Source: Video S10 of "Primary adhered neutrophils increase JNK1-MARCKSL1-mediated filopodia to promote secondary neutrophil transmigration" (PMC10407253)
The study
The authors perfuse human neutrophils over cultured endothelial monolayers inflamed with TNFα, and use live imaging, kinase sensors, inhibitors and overexpression to study how endothelial signalling relates to neutrophil adhesion, crawling and diapedesis (crossing the monolayer).

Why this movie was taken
It appears to be the mock-treated (DMSO, 30 min) control for a set testing ERK, JNK and p38 inhibitors. The identification is unsure: sibling movies with an inhibitor or with overexpressed GFP constructs have the same format, and no treatment label is visible in the frames supplied. Primary HUVECs, TNFα-treated overnight, form a monolayer in a flow chamber; primary human neutrophils are added at the start under flow (0.8 dyne/cm²). Single panel, greyscale transmitted-light widefield, 10x objective; no fluorescent marker is evident. The printed clock (min:sec) runs from 00:00 to 15:04, about 11 s per frame on average over 84 frames (the methods state images every 5 s). Scale bar 100 µm.

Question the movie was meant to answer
How do neutrophils behave on the inflamed endothelial monolayer over 15 min of flow, as a reference for the treated conditions?

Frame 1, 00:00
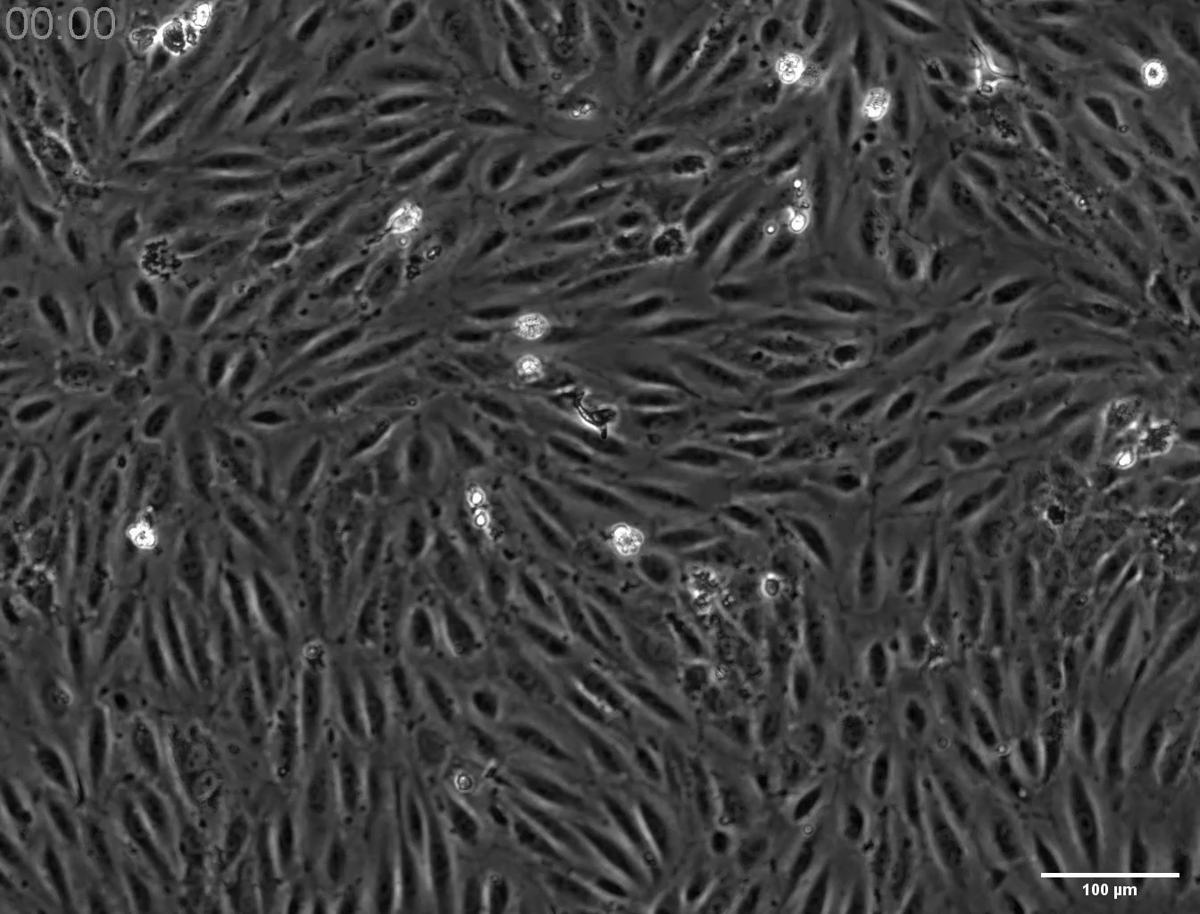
The endothelium here is an inflamed but closed sheet, waiting for its leukocytes. HUVECs fill the field without obvious gaps, their spindle-shaped bodies packed side by side in swirling patches. Neighbouring patches point in different directions, so the cells have not aligned to a common flow axis; the elongation probably owes more to crowding and overnight TNFα.

From other work, TNFα makes endothelial cells display E-selectin, ICAM-1, VCAM-1 and chemokines. Passing neutrophils are slowed by selectins, arrest through activated β2 integrins, crawl in search of an exit, and squeeze across, mostly at cell junctions. Endothelial kinases such as ERK, JNK and p38 may tune these steps, and this run, probably the DMSO control, should show the unperturbed sequence at 0.8 dyne/cm². In phase contrast, a neutrophil above the sheet should look bright and one beneath it flat and dark, so loss of brightness can report crossing.

Recruitment has not visibly begun. The few scattered bright, rounded bodies are often granular and about 20 µm wide, large for neutrophils, so most are probably dying or detaching endothelial cells, with debris among them. A few smaller ones could be early neutrophils; only movement will tell.

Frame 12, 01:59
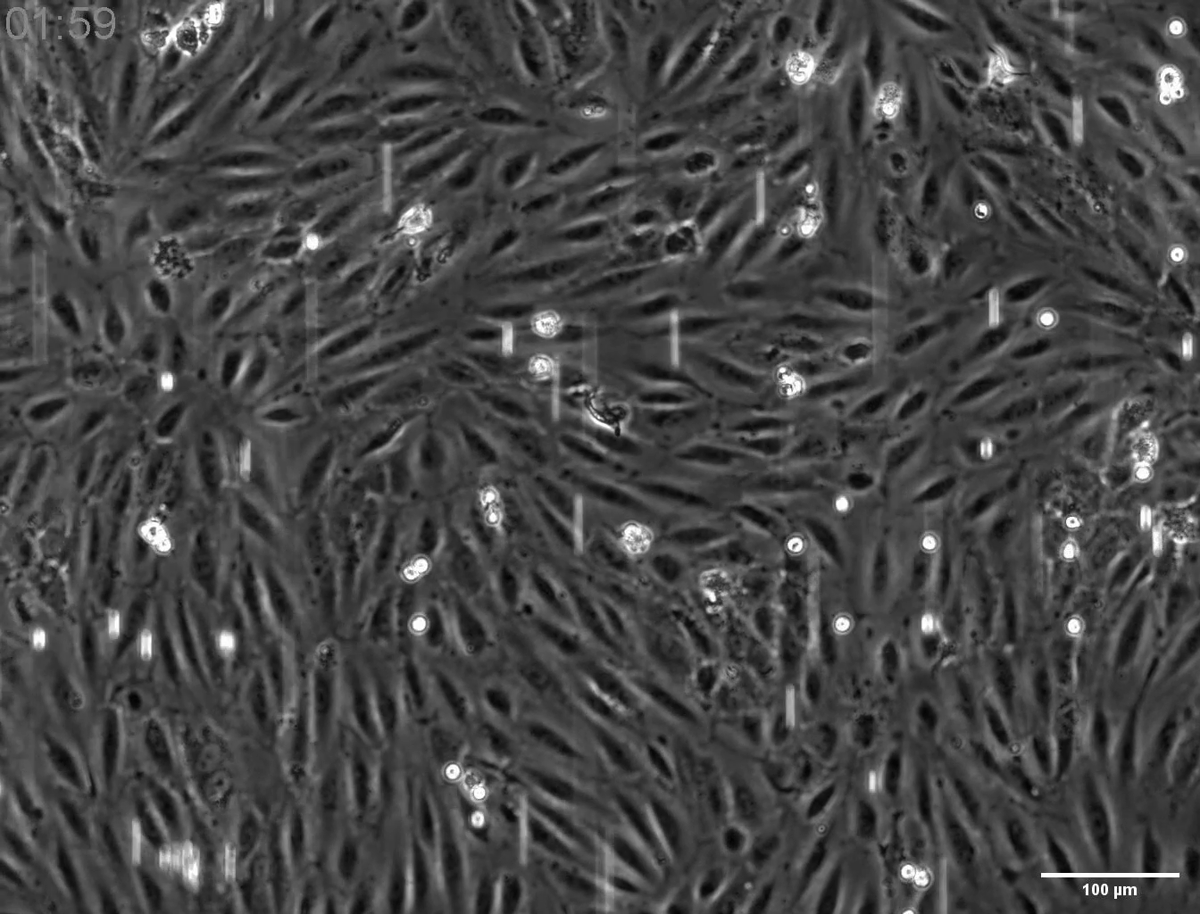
Neutrophils have now reached the inflamed sheet, and capture has begun within seconds. None are visible until after 01:16; about a dozen appear at 01:27 as short, soft-edged bodies, so the first arrivals are moving slowly. By 01:38 many cross the field as streaks, all along one flow axis, and by 01:59 roughly 30 sharp, round cells about 10 µm wide sit on the endothelium. Streak length reports speed during the exposure: long, faint streaks are free-flowing cells, some probably higher in the stream, while short, bright ones are slower cells near the surface, probably rolling on selectins. The sharp cells are at least momentarily arrested, presumably through β2 integrins. Two compact cells seen at 01:38 are gone from those spots by 01:59, so early contacts may be reversible.

Some neutrophils sit in pairs or beside the older rounded bodies, perhaps through neutrophil-to-neutrophil capture or local disturbance of flow. All still look round and bright, with no sign of crossing. Most bodies present at the start stayed put before any neutrophils arrived, which supports their being endothelial remnants.

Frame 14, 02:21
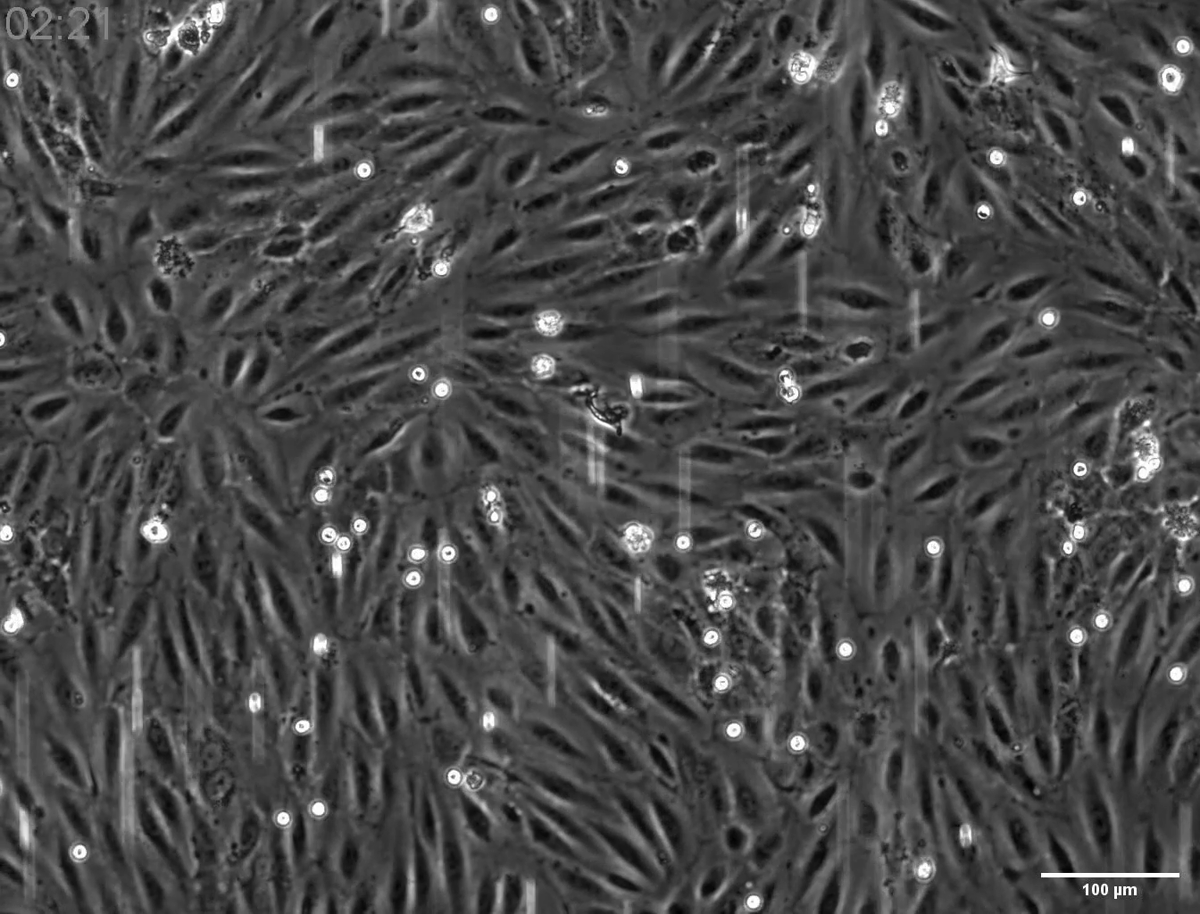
The inflamed endothelium is now catching neutrophils faster than it loses them: sharp, round cells have nearly doubled, from about 30 to between 50 and 60, in 22 seconds. The contacts differ in strength. Several neutrophils hold almost the same spot throughout, as expected for firm integrin-mediated arrest. Others seem to creep about 10–20 µm downstream between 02:10 and 02:21, so roughly 1–2 µm/s. That fits slow rolling, probably on E-selectin with partly engaged β2 integrins, because the shifts all follow the flow axis. Some sharp cells are therefore not arrested, as I suggested earlier; they simply move too little during one exposure to blur.

Turnover also continues: a pair and a single cell seen at 01:59 have left their places, so many contacts still fail. Loose groups of new arrivals may mark adhesive patches or neutrophil-to-neutrophil capture. Nearly all neutrophils remain round and bright, with no clear crossing, and the endothelial sheet looks unchanged.

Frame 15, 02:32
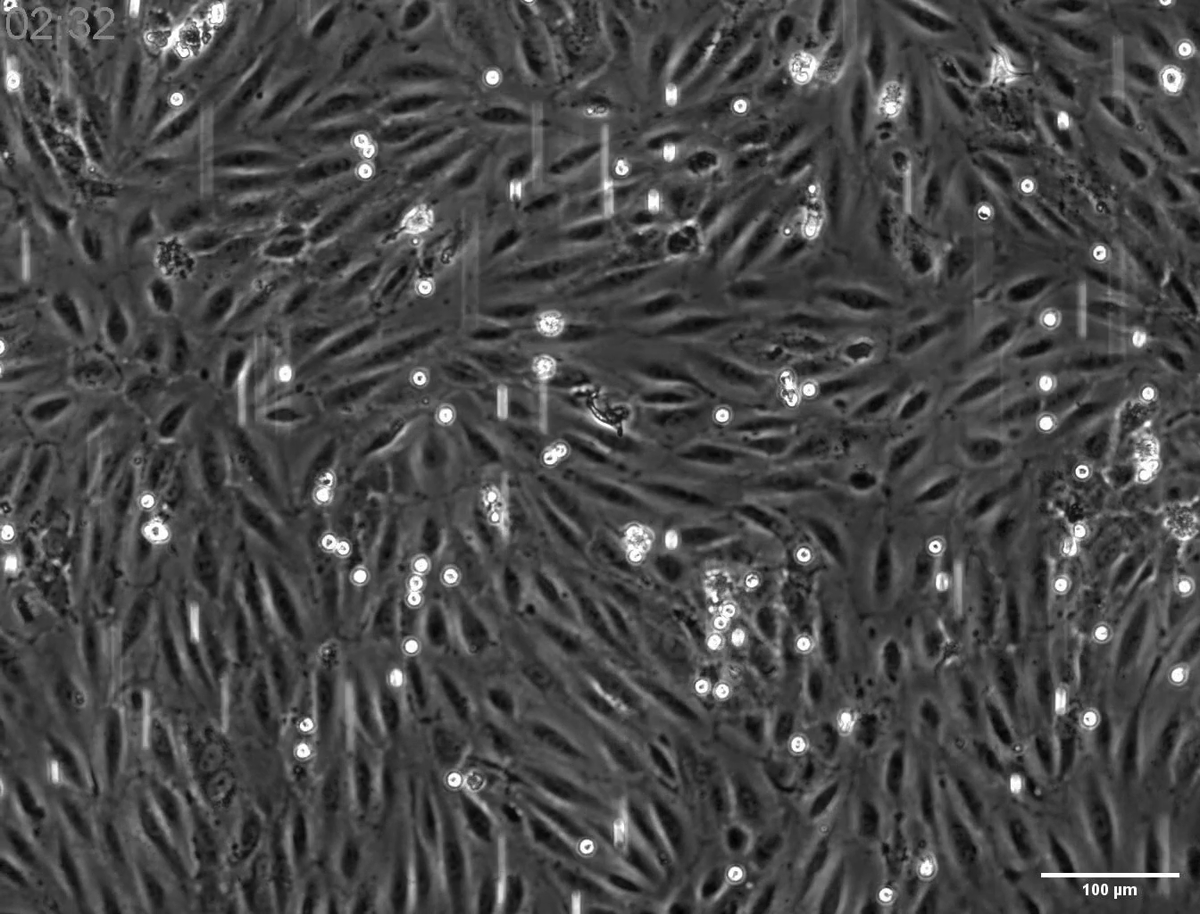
The endothelium keeps gaining neutrophils, from 50–60 sharp, round cells to about 70–75 in 11 seconds, so net capture now runs at one to two cells per second. These cells fall into a range of adhesion strengths. Several hold their places across the interval, as expected of integrin-mediated arrest, while others shift downstream by about 15–45 µm. If I have matched them correctly, that is roughly 1.5–4 µm/s, extending my earlier rolling estimate upward and fitting E-selectin bonds that form and break. Some cells vanish from their places, having either rolled on or detached.

Arrivals are partly clustered: two settle beside a neutrophil that stays arrested, three line up along the flow, and others gather at or just downstream of granular endothelial remnants. Capture by already bound neutrophils, slowed flow behind obstacles, or stickier endothelium could each explain this. Neutrophils remain round and bright, without visible spreading or crossing, and the sheet shows no new gaps.

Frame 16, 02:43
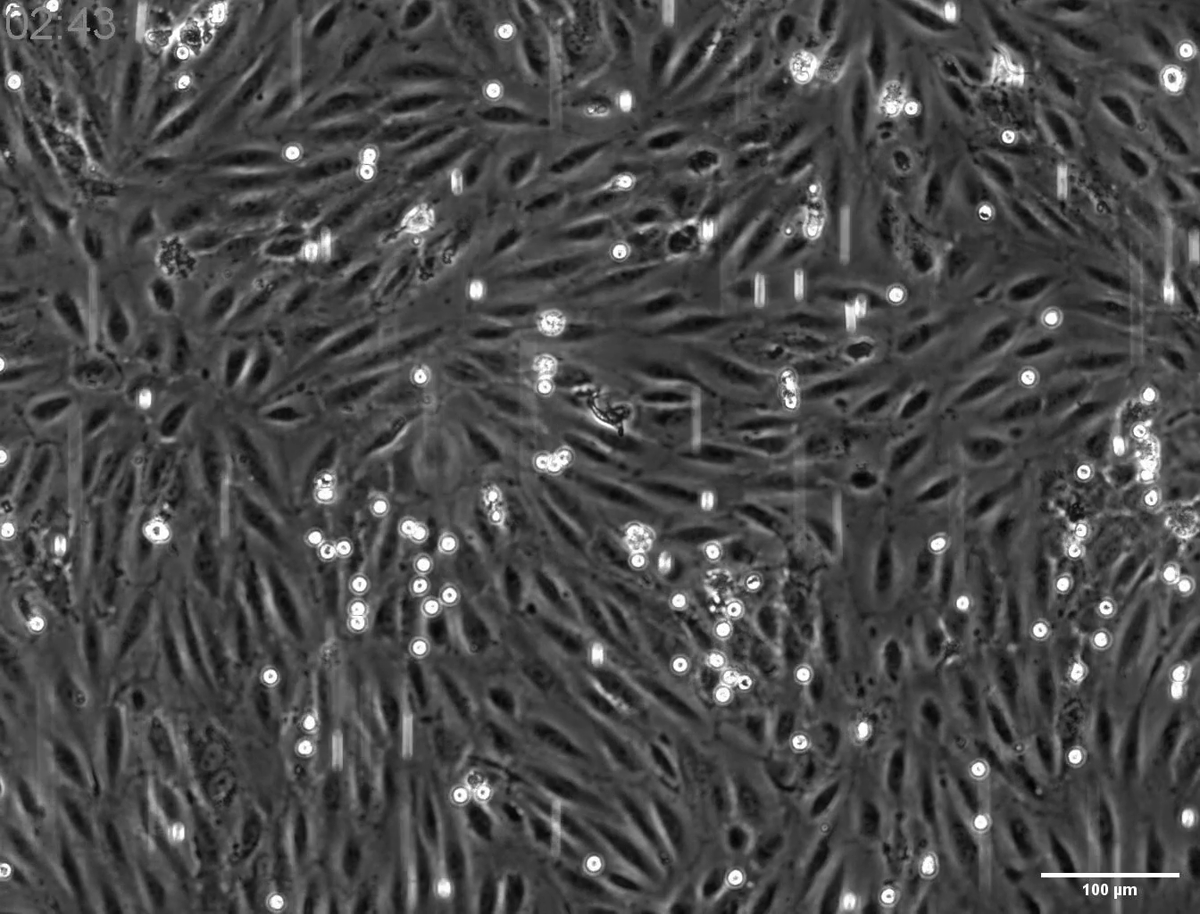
The inflamed endothelium keeps accumulating neutrophils, from about 70–75 to nearly 90 sharp, round cells in 11 seconds, so net capture continues at one to two per second. Retention is patchy. In the main loose cluster most neutrophils keep their places or slip only 5–15 µm downstream, and about six more have joined them. Elsewhere, several isolated cells from 02:32 have gone from their spots, having rolled away or detached.

Newcomers often stop beside held neutrophils: one makes a pair a trio, and another arrives as a single cell shifts about 10 µm, both now resting against an endothelial remnant. This strengthens the case for local capture, probably through L-selectin binding PSGL-1 between neutrophils, though stickier endothelium in these patches would also fit, and would better explain the cluster members that do not touch.

The slight slips suggest that rolling is giving way to integrin-mediated arrest, but neutrophils remain round and bright, without clear spreading or crossing, over an intact-looking sheet.

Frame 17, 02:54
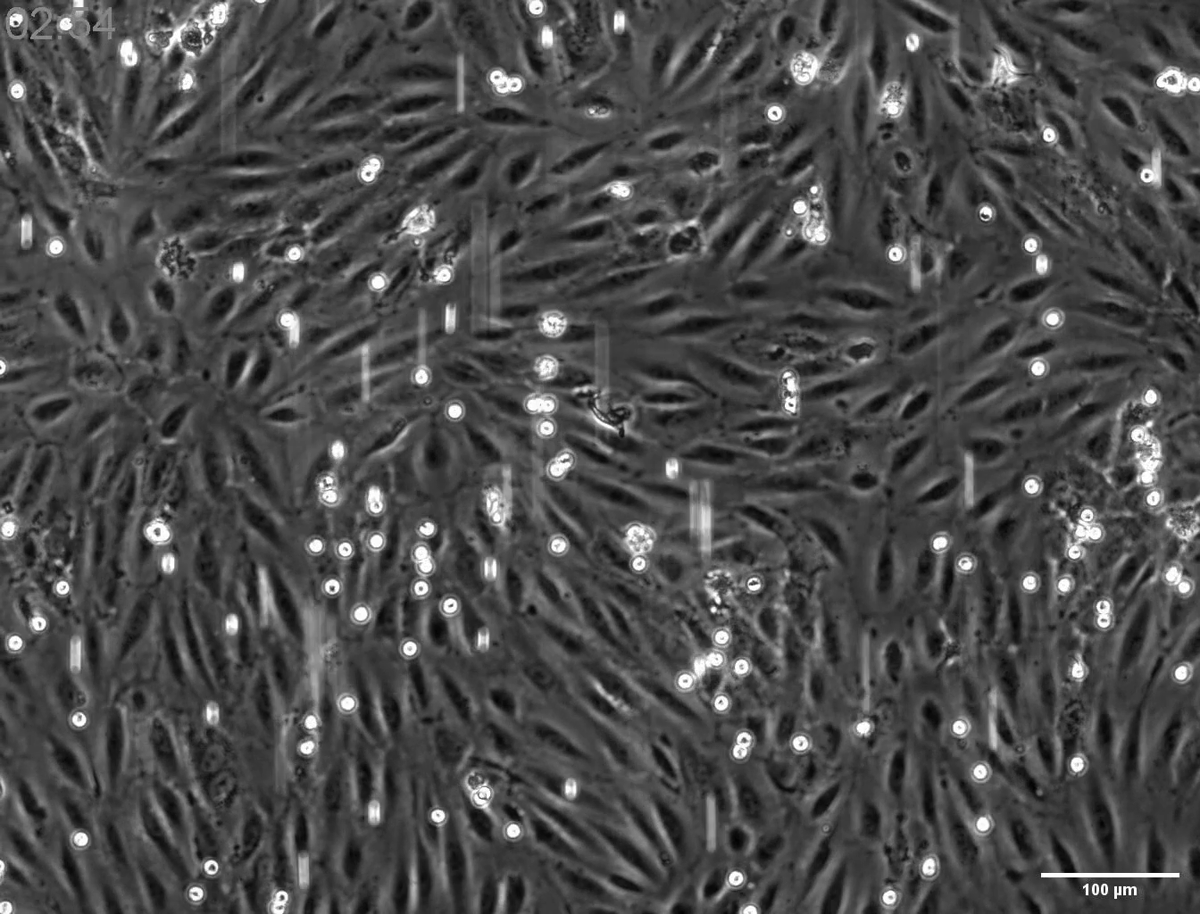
The inflamed endothelium is still gaining neutrophils, but more slowly, now roughly 95–100 sharp, round cells, as capture and loss both run alongside firm arrest. In the main loose cluster, about five neutrophils stay put or slip under 10 µm, while a file of three along the flow has broken up and several others have left their spots. New arrivals partly refill the patch, so its number falls only slightly. My earlier suggestion that rolling was giving way to arrest therefore holds for only some of these cells.

Neutrophil contacts with each other are also reversible: a touching trio is now a pair, with a single cell about 60 µm downstream that may be the lost member. If so, it moved at 5–6 µm/s, compatible with selectin rolling. Other pairs hold, including one beside an endothelial remnant, presumably through β2 integrins. Exchange within a persisting patch slightly favours locally stickier endothelium. Neutrophils still look round and bright, with no clear spreading or crossing.

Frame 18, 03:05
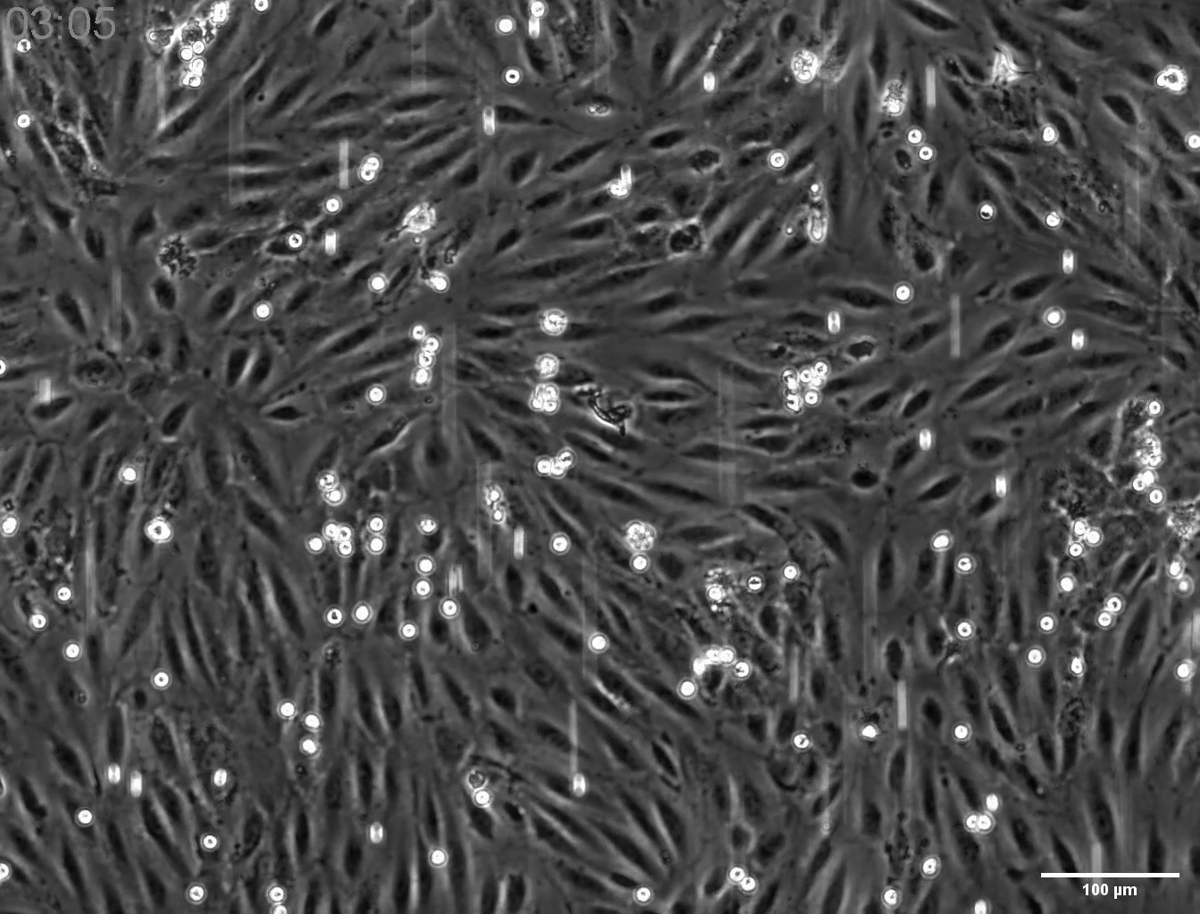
The inflamed endothelium now holds slightly more than 100 neutrophils (crowding makes the count rough), and the newest arrivals are joining cells already held. Where one neutrophil held its place, three more now queue directly upstream of it. A pair beside a remnant has become a trio, and about four cells have joined a small row elsewhere. Captured cells usually seed followers downstream, so the upstream queue points instead to rolling cells running into an arrested one, perhaps helped by L-selectin–PSGL-1 bonds. That shifts my emphasis back from sticky patches alone.

Loss continues: a trio and a touching pair have gone. Some cells still slip 20–30 µm downstream (2–3 µm/s), while many in the main cluster barely move, consistent with integrin arrest. One cell appears as a long streak ending in a bright, compact body, probably braking onto the surface, unless two cells overlap.

One stationary neutrophil in the main cluster looks more irregular, possibly beginning to spread; no crossing is evident.

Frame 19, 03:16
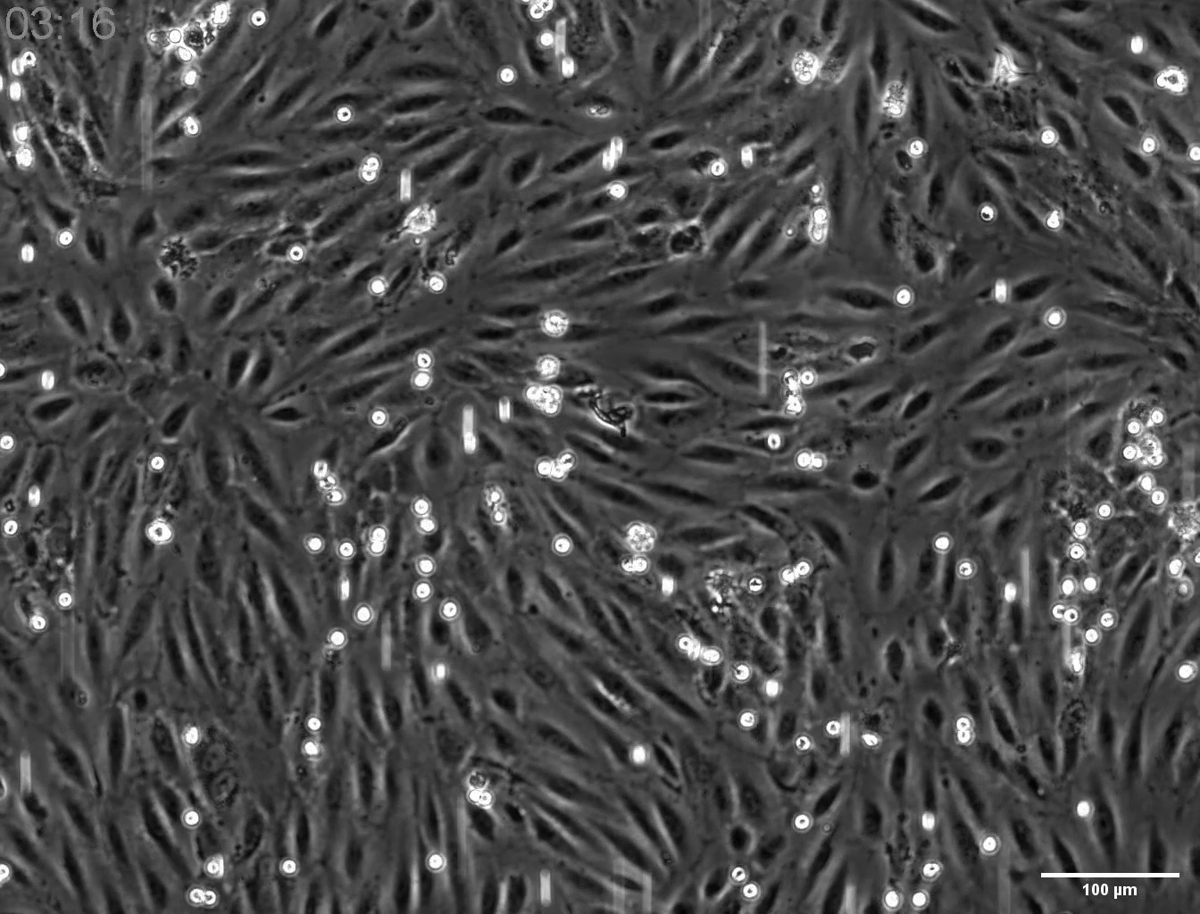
The inflamed endothelium still gains neutrophils, now roughly 110–120, but exchange is high and the groups formed on arrival prove fragile. Of the three neutrophils queued upstream of an arrested one, two have gone while it and one neighbour remain, so if collision built that queue, its contacts were weak. A compact cluster has lost about half its members, and a pair about 50 µm downstream may be the lost cells; if so they moved at 4–5 µm/s, within selectin-rolling range. A touching trio has also gone.

Gains concentrate beside the granular endothelial remnants on one flank, where newcomers fill in around cells that have barely moved, which again fits stickier endothelium or sheltered flow. Many main-cluster cells hold firm, as expected of β2-integrin arrest.

One held neutrophil has changed from compact to teardrop-shaped, oblique to flow, so motion blur is unlikely; it may be starting to polarise for crawling. No crossing is evident.

